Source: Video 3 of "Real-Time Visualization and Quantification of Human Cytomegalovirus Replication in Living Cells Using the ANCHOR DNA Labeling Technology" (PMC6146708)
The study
The authors engineer a human cytomegalovirus (TB40-ANCHOR3) that carries a DNA target sequence, ANCH3, and a gene for its binding protein fused to GFP (OR3-GFP), so that infection can be followed in living human cells without fixation or staining.

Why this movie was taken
It is part of the basic description of the course of infection in single cells. MRC5 human lung fibroblasts were infected at a multiplicity of infection of 0.5; no drug treatment is mentioned. Green is OR3-GFP: unbound protein gives diffuse fluorescence through the cell, and protein gathered on ANCH3-tagged viral DNA gives bright spots. Single panel, wide-field fluorescence, 63x objective, one picture every 5 min from 48 h to 67 h after infection. No clock or scale bar is visible in the frames supplied.

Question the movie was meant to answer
How do the shape of infected cells and their GFP signal change, if at all, over this period, and do neighbouring cells behave alike?

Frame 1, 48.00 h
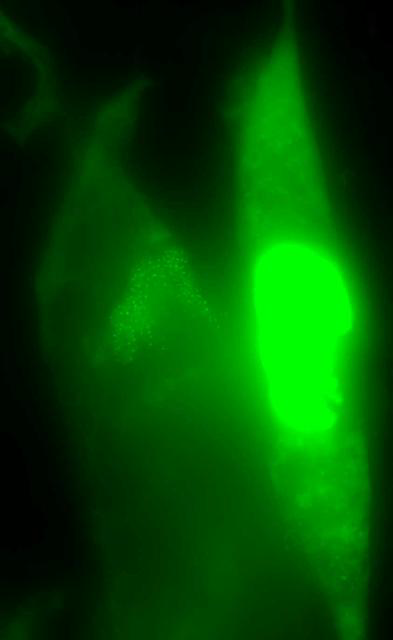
Human cytomegalovirus replicates its DNA in the fibroblast nucleus. In other work, genomes amplify there in replication compartments, and capsids packed with DNA then leave for a cytoplasmic assembly zone beside the nucleus, where they gain tegument and envelope. Here the virus supplies its own reporter: infected cells make OR3-GFP, which spreads diffusely when unbound and concentrates wherever ANCH3-tagged genomes accumulate. Total signal therefore reports viral gene expression, while spots or dense nuclear signal can report viral DNA. The movie asks how cell shape and these signals change from 48 to 67 h, and whether neighbours keep pace.

At 48 h the neighbours are already far apart. One spindle-shaped fibroblast is heavily loaded with OR3-GFP. Its large nucleus, notched along one side, is saturated, which fits abundant viral DNA binding the reporter, although saturation hides individual compartments and cannot separate bound from free protein. Its cytoplasm holds diffuse OR3-GFP and faint grains toward one end. It remains elongated and attached.

The broad neighbour is much dimmer, with tiny puncta in an arch and no clearly outlined nucleus. These may be tagged genomes in a weakly expressing cell, perhaps in a curved nucleus or around it; cytoplasmic vesicles or autofluorescent granules remain possible. At an MOI of 0.5, unequal viral dose or timing probably contributes to the difference.

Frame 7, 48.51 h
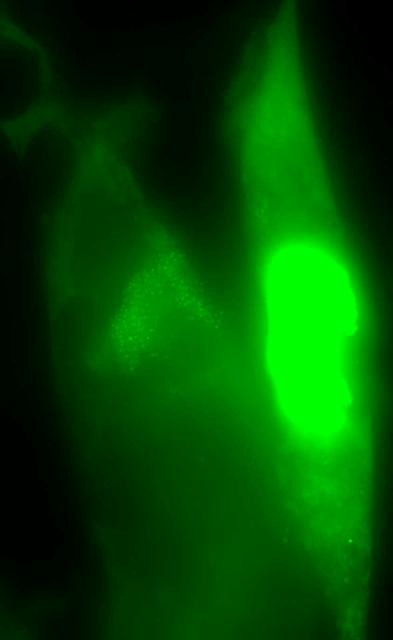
The heavily infected fibroblast is remodelling its nucleus without losing its elongated, attached shape. Over half an hour the smooth side of the nucleus gradually develops a shallow indentation opposite the existing notch, giving it a slight waist, while the small clefts lower on the notched side become shallower. The cytoskeleton pressing on a compliant, virus-swollen nucleus, or a slight nuclear rotation, could do this; in other work, HCMV nuclei deform around the assembly zone, but no such zone is resolved here. OR3-GFP still saturates the nucleus, so further DNA replication cannot be judged.

The dim neighbour draws its flank inward, and its upper extension lowers and fades, probably through partial retraction or lifting out of focus. Its puncta keep the same arch, which suggests that they are confined to, or anchored around, a stable structure rather than dispersing. That fits a curved nucleus but does not rule out a perinuclear organelle. Its OR3-GFP does not clearly rise, so the two cells remain far apart.

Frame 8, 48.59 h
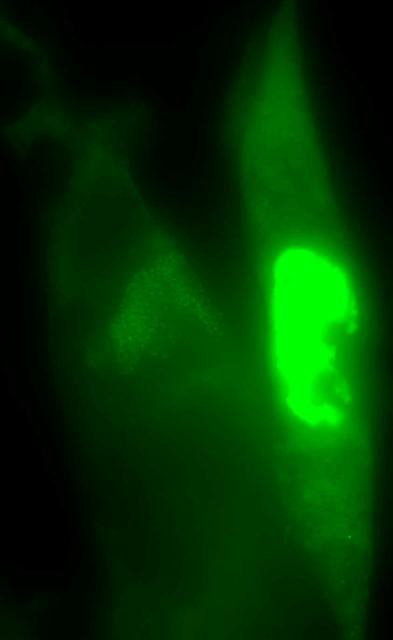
The heavily infected nucleus now shows that OR3-GFP is unevenly distributed inside it. Both cells and their surroundings dim together within five minutes, which points to lower illumination or exposure rather than to loss of viral DNA or reporter, and the lower brightness uncovers structure that saturation had hidden. A dense mass fills most of the nucleus, but its notched side is scalloped by two weaker bays, the lower one partly enclosed by brighter patches. The mass is probably replication compartments packed with ANCH3-tagged genomes. The bays could be nuclear regions with little viral DNA, such as displaced host chromatin or a nucleolus, or folds of the envelope around cytoplasm.

The waist and shallower clefts reported at 48.51 h may have reflected the edge of saturation more than nuclear remodelling, since the smooth side now looks nearly straight.

The dim neighbour's puncta keep their arch, so its infection state has not visibly changed.

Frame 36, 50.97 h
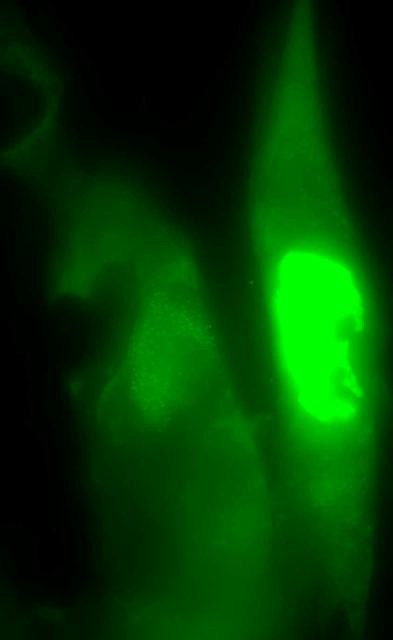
The dim fibroblast is pulling in and reshaping while its infected neighbour stays spread and spindle-shaped. Its upper end withdraws gradually toward the cell body, and its flank draws away from the neighbour, opening a gap still crossed by a thin strand from about 50.2 h, probably a retraction fibre or remaining contact. On the opposite flank a hollow deepens, mostly after 50 h. Actomyosin contraction with loss of adhesions would do this; HCMV rounds fibroblasts in other work, but ordinary motility is also possible.

Its diffuse signal rises by about 60%, whereas the neighbour's cytoplasm gains about a fifth in the upper process and stays flat in the lower one, so brighter illumination alone cannot be the cause. New OR3-GFP may be accumulating, but contraction also thickens the cytoplasm. The puncta move with the cell body and their arch narrows, so they remain tied to an internal structure, without growing into replication compartments.

The heavily infected nucleus keeps both bays, which slightly narrow. Their persistence supports real regions poor in OR3-GFP, though saturation may exaggerate the narrowing.

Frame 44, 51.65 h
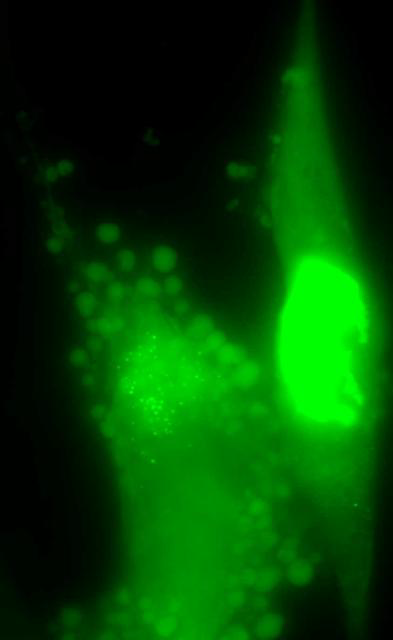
The dim fibroblast has gone from contracting to blebbing violently, so the earlier retraction now looks like a prelude to collapse rather than ordinary motility. Its upper end draws in and leaves a thin strand by 51.31 h; blebs then appear within five minutes along the strand and flank, and cover much of its margin by 51.56 h. Cortical actomyosin pressure probably drives cytoplasm through weak points where membrane detaches from cortex. Apoptosis is possible but unproven: HCMV suppresses it, and in other work infection ends by caspase-independent fragmentation, first seen at 120 h with one strain (PMC2528007). The blebs hold diffuse OR3-GFP, so their membranes have not grossly leaked. The body's signal doubles in half an hour while the neighbour's cytoplasm stays nearly flat, which fits thickening better than new reporter.

The puncta brighten and gather into a looser cluster, but none clearly enter the blebs. Compaction and focus could explain this without new viral DNA.

The heavily infected cell changes shape as the collapse begins. Between 51.14 and 51.22 h its upper flank indents, the upper part of its nucleus narrows and the lower part bulges toward the neighbour, perhaps because tension across their contact changes. Spheres appear beside the flank then, about ten minutes before the neighbour's first clear blebs, so they may be its own. The nucleus remains saturated, with the bays less distinct.

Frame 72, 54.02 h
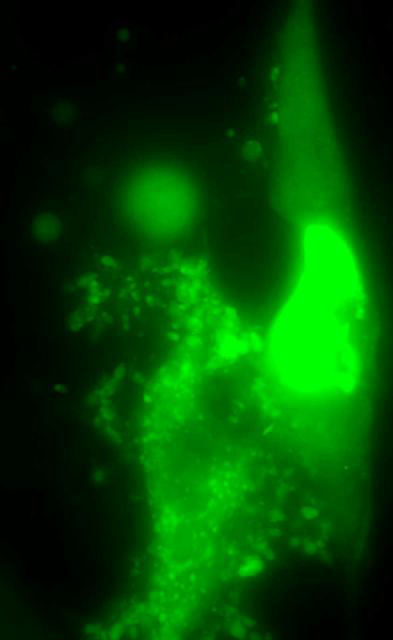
The dim fibroblast completes its collapse and breaks apart. By 52.07 h its blebbing upper region has gathered into a rounded body that still holds a few puncta. The small blebs then shrink into granular, OR3-GFP-bright remnants that stay attached, while the body rounds up and separates between 53.26 and 53.60 h, now blurred, probably because it has lifted off the substrate. It may carry the nucleus, but the puncta are no longer resolved, so the fate of any tagged genomes is unknown. Retained reporter in the fragments fits apoptosis-like dismantling better than immediate lysis; the brighter granules probably reflect condensation rather than viral replication.

The heavily infected cell stays attached and spindle-shaped. Its nucleus shifts slightly toward the upper process and gradually becomes pear-shaped as the smooth side caves in above the contact with the remnants. This change is too large to be a saturation effect, so it is real deformation, perhaps from cytoskeletal tension or an unresolved assembly zone. The bays persist, and death does not visibly spread to this cell.

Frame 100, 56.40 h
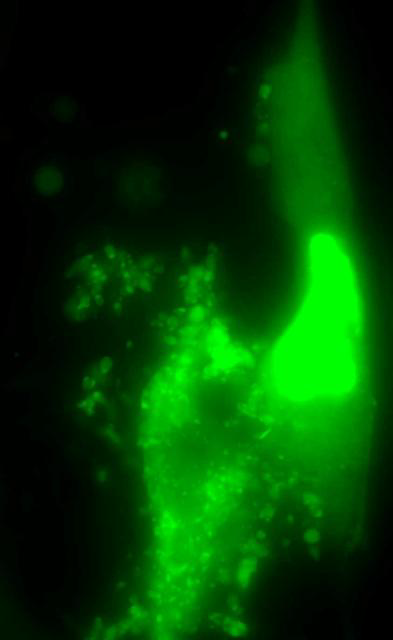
The detached body of the dead fibroblast loses about four-fifths of its OR3-GFP within five minutes, between 54.11 and 54.19 h, then persists as a faint round ghost in the same place. Because small spheres nearby keep their signal and the neighbour's cytoplasm dims by only a few per cent, dimmer illumination is not the cause. Its plasma membrane has probably ruptured and released soluble reporter, as apoptotic cells often do late elsewhere, although a further shift out of focus could contribute. The attached remnants stay bright while their upper strand thins into separate granules, so they probably remain sealed or hold condensed, trapped protein.

The heavily infected cell remains alive-looking and spindle-shaped. Its upper process broadens gradually, by roughly a tenth, toward the adjacent spheres, which weakly suggests renewed spreading after the earlier indentation. Its nucleus narrows slightly and keeps its pear shape, while the lower bay disappears by about 55.2 h and the upper one becomes barely visible by 56.40 h. Expanding replication compartments could fill these bays, but nuclear rotation or saturation could also hide them. The bays are therefore less permanent than the earlier notes implied.

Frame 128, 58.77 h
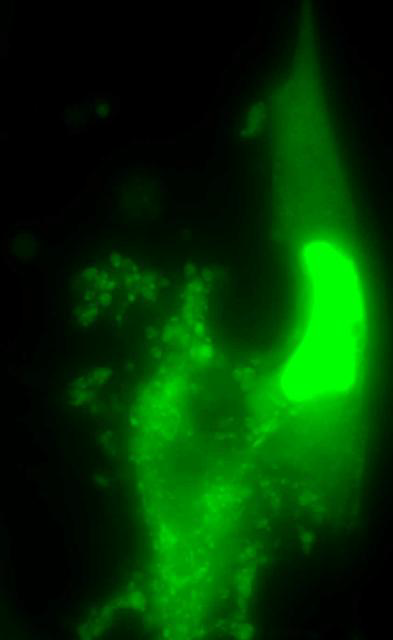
The infected fibroblast's nucleus is probably being bent by its own cytoskeleton, as the pear becomes kidney-shaped. The base narrows gradually and, mostly after 57.5 h, the upper end leans toward the dead neighbour. The hollow lies against the cell's free edge, with little OR3-GFP-filled cytoplasm between, which favours tension along that edge over the assembly zone suggested earlier. In other work, though, a kidney-shaped nucleus wrapping an assembly compartment is typical of HCMV (PMC3447744), so that cause is not excluded. The upper flank stays spread and ends in a sharper corner just above the nucleus, possibly an adhesion anchoring such an edge. A trace of the upper bay persists, so it was never fully filled. Saturation still hides any change in viral DNA load.

The dead cell's brightest remnant starts to fail after 58.35 h: its core dims within five minutes and the surrounding signal drains steadily, halving by 58.77 h and leaving a dark gap and a few vesicles. Its outline first persists in place while it dims, which fits leakage of OR3-GFP better than floating away. The other remnants lose only about a tenth, so the earlier picture of stable, sealed fragments holds only for a time.

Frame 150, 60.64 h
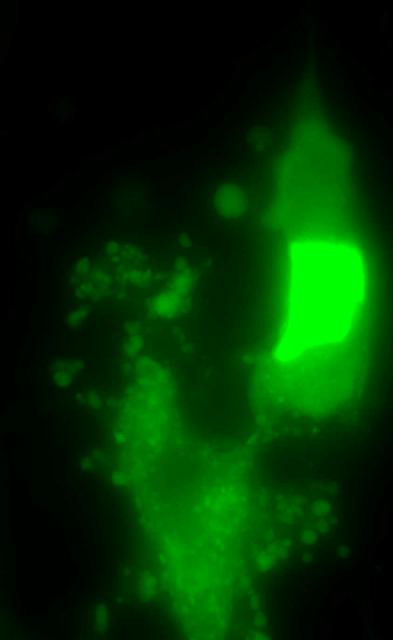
The heavily infected fibroblast now starts the same contraction and blebbing that destroyed its neighbour, about nine hours later. Its lower process gives way first: a dark gap opens beside the remnants from about 59.7 h and widens. Large blebs bulge from the upper process by 60.30 h. By 60.64 h both processes have shortened into blunt lobes, leaving a faint tapering tip above and, beside the upper flank, a sphere that is probably a shed bleb. Loss of adhesion under actomyosin tension probably drives this. The cytoplasm brightens as it thickens, so it has not grossly leaked OR3-GFP.

The nucleus shortens and broadens into a block as its hollow shallows, slightly at first, then abruptly with the retraction. This supports stretching by the anchored cell edge as the cause of the kidney shape. It remains saturated, with no visible fragmentation, so apoptosis is unproven. The earlier note that death had not spread held only for a time, though intrinsic viral damage could explain the delay without any signal from the neighbour.

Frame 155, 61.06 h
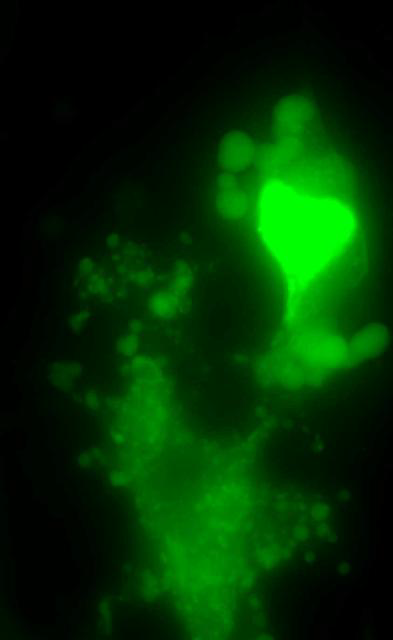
The heavily infected fibroblast is now in full collapse, and its contraction pulls the nucleus toward the upper process while one lower corner stays tethered. Over 25 minutes the nuclear block becomes a broad wedge, and that corner draws out into a tail that thins steadily, falling below saturation by 61.06 h. The tail is probably nuclear envelope and contents held by remaining cytoskeletal links, though a strand of OR3-GFP-rich cytoplasm could look similar. The nucleus stays in one main piece and its signal does not spill out, so neither gross rupture nor fragmentation is evident.

The lower lobe, smooth at first, breaks into a cluster of blebs from 60.72 h, and the shortening upper process gains large ones mainly after 60.89 h. The spheres beside the upper flank change number, shape and position every five minutes, so the one I called a shed bleb may still be attached, out of focus. The blebs stay filled with OR3-GFP, so their membranes remain largely sealed. The earlier cell's remnants barely change.

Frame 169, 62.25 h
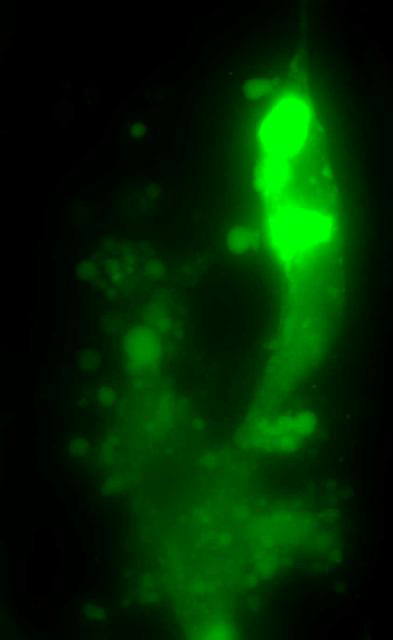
The heavily infected nucleus is pulled and squeezed into two masses, while the cell itself reverses its collapse. At 61.15 h a saturated sphere suddenly stands beside the blebbing upper flank, while the saturated area of the main mass has halved in five minutes. The sphere is replaced by a bright arm by 61.23 h, and saturated material swells outside the flank again by 61.49 h, as a sphere on a short neck. It folds back, then swings into the upper process by 61.83 h, leaving a dimmer bridge to a smaller, still tethered block. Contractile pressure probably herniates nuclear contents back and forth, helped by a lamina that the viral kinase UL97 disrupts in other work (PMC2625439). Bright grains appear in the upper cytoplasm from 61.15 h, so some material may escape, or they may be vesicles. The surrounding cytoplasm does not flood with OR3-GFP, so most stays confined or DNA-bound, though a reporter-filled bleb could also saturate.

Both processes lengthen again from about 61.5 h, the upper one ending in a fine tip and the lower in a taper beside a bleb cluster. My "full collapse" was therefore premature: renewed spreading suggests a working cytoskeleton, although survival is unproven.

The earlier cell's remnants change abruptly after 62.08 h, blurring as their upper end becomes a sphere, probably by swelling or lifting.

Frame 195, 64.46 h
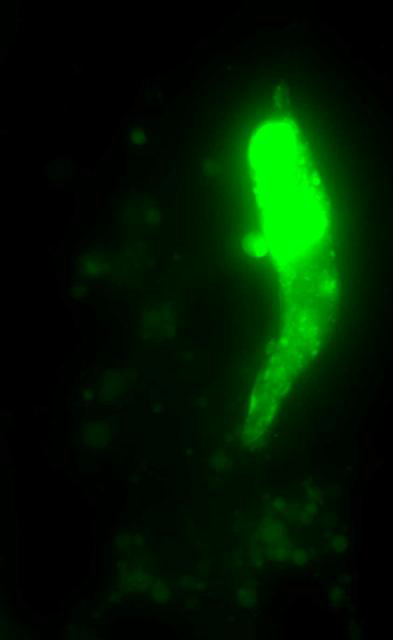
The heavily infected fibroblast stops blebbing and settles into a compact spindle, while its two nuclear masses merge into one saturated body. The bridge between them saturates by about 62.6 h, and the gap beside it then fills gradually until about 63.7 h. Relaxing tension may let one herniated nucleus reunite, but thickening cytoplasm or OR3-GFP leaking through a damaged envelope could fill the gap too.

The lower bleb cluster folds into the process by 63.01 h, and the fine upper tip shortens to a stub by 63.35 h, so the renewed spreading was brief. The cytoplasm brightens and becomes grainy as the lower process narrows slightly, which suggests condensation. Its puncta could be tagged genomes in exiting capsids, but vesicles or protein clumps are equally possible. The near-stationary outline after 63.7 h may mean recovery or terminal arrest.

The earlier cell loses its last large remnants. They blur and dim through 62.67 h, then both the swollen upper mass and the broad lower body vanish within five minutes, while the neighbour does not dim. Sharp, dim vesicles remain on the substrate beneath, so the blurred layer above probably floated off, though rupture is possible.

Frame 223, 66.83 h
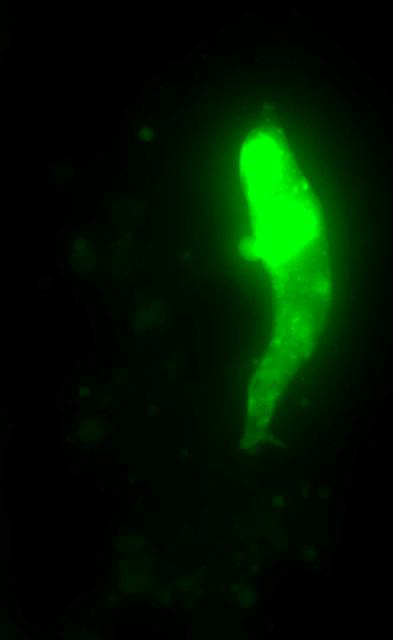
The heavily infected fibroblast has stopped collapsing and holds its compact spindle almost to the end of the recording. It still retains OR3-GFP throughout its cytoplasm, so its membrane has not grossly ruptured. From about 66.07 h its lower tip splays into a small fork, clear by 66.41 h. The fork could be fresh protrusions, which would mean a working cytoskeleton, or fibres exposed by slight retraction. The small bleb on its flank persists, slightly smaller, so cortical activity is low.

The nuclear signal falls just below saturation between the two lobes, mostly after 66.07 h, and a notch reappears by 66.83 h. The merger I described at 64.46 h was therefore probably at least partly saturation or overlying cytoplasm, and the nucleus may have stayed lobed. Cytoplasm and remnants dim too, so bleaching or weaker illumination is likelier than loss of viral DNA, though slow reporter leakage remains possible.

The dead neighbour's last vesicles fade and thin out. The two cells did not behave alike: one disintegrated by 54 h, while the other remains intact, its survival uncertain.

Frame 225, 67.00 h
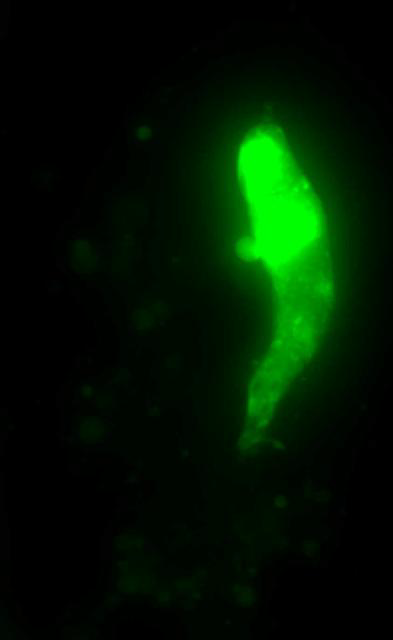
The surviving fibroblast keeps its compact spindle shape and its OR3-GFP to the end, but its surface is still slightly active. The small flank bleb rounds up and protrudes a little further over ten minutes, dimming slightly, so cortical pressure has not gone. This fits fluid entering or reporter thinning out as the bleb swells, though the change is small.

At the lower tip, the side prong of the fork is still continuous with the process at 66.92 h; only at 67.00 h does its neck dim, while its end stays bright. Because this shows at a single time, it may be thinning of a fibre or a focus shift, and it does not settle whether the prong is a retraction fibre or a protrusion. The fork therefore remains weak evidence of recovery.

The nucleus keeps two lobes and stays saturated, so its viral DNA load remains unmeasured. The cytoplasmic puncta hold their places, and nothing shows whether they are capsids. The recording therefore ends with this cell sealed but not clearly recovering, and its neighbour reduced to faint debris.

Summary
HCMV replicates its DNA in the fibroblast nucleus. Total OR3-GFP follows viral gene expression, and its concentration on ANCH3 can mark viral genomes. At 48 h one spindle-shaped fibroblast had a saturated nucleus, probably rich in viral DNA, while its broad neighbour was dim with an arch of puncta.

The dim cell retracted by 50.97 h, blebbed from about 51.4 h and broke apart by about 53.6 h. Its rounded body lost about four-fifths of its signal within five minutes near 54.15 h, probably through membrane rupture. The attached remnants outlasted it; one drained from 58.4 h and the last large ones vanished at about 62.7 h, leaving dim vesicles.

The bright cell's flank and nucleus bent as its neighbour's collapse began, and its nucleus became kidney-shaped by 58.77 h. It contracted from about 59.7 h and blebbed strongly from about 60.3 h. Saturated material pushed out at 61.15 h, and the nuclear signal lay in two masses by about 62 h. Blebbing then subsided, leaving a compact, OR3-GFP-filled spindle from about 63.7 to 67 h. Actomyosin tension and adhesion loss probably drove both collapses, but neither was measured.

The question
The movie answers partly. Shape clearly changes: both cells retract and bleb, but about nine hours apart and with different outcomes. The dim cell is spread at 48 h, retracting at 50.97 h and fragmented at 58.77 h. The bright cell is spread until 58.77 h, contracted with divided nuclear signal at 62.25 h, and compact but sealed at 67 h. The authors' legend calls this lysis by blebbing induced by the virus; only the dim cell visibly lost its contents.

OR3-GFP also changes: the dim cell's signal more than doubles in under an hour as it contracts, then fades after death. Saturation, thickness, focus and illumination prevent these changes from measuring viral DNA or expression. Two cells, without an uninfected control, cannot show what is typical or that infection caused the collapse.

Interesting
First, the dimmer cell died first, so reporter load did not predict death here. It may have been at a different infection stage, or have failed to block death. In other work HCMV infection ends in caspase-independent fragmentation, held back by the viral protein vMIA (PMC2528007), so blebbing need not mean apoptosis. The order is certain; the cause is a guess. Many cells could be tracked from infection with caspase and membrane-integrity dyes, with and without caspase or serine-protease inhibition.

Second, the bright cell stopped blebbing and kept its reporter for hours. This could be viral restraint of death, recovery or terminal arrest. The pause is clear; survival is uncertain. Longer imaging with mitochondrial-potential and viability dyes would help.

Third, its nucleus bent, and saturated material then moved out, into the upper process, and partly rejoined. Tension may deform or herniate a nucleus whose lamina the virus disrupts (PMC2625439). Another video of this study, at 63 to 66 h, shows a blebbing cell whose nuclear signal also sends out a bright lobe, then breaks into grains, which supports herniation; here most of it stayed together. Bending is fairly certain, herniation moderately so, because a reporter-filled bleb could look alike. Shorter exposures, confocal imaging of labelled lamina and DNA, and myosin inhibition would test this.

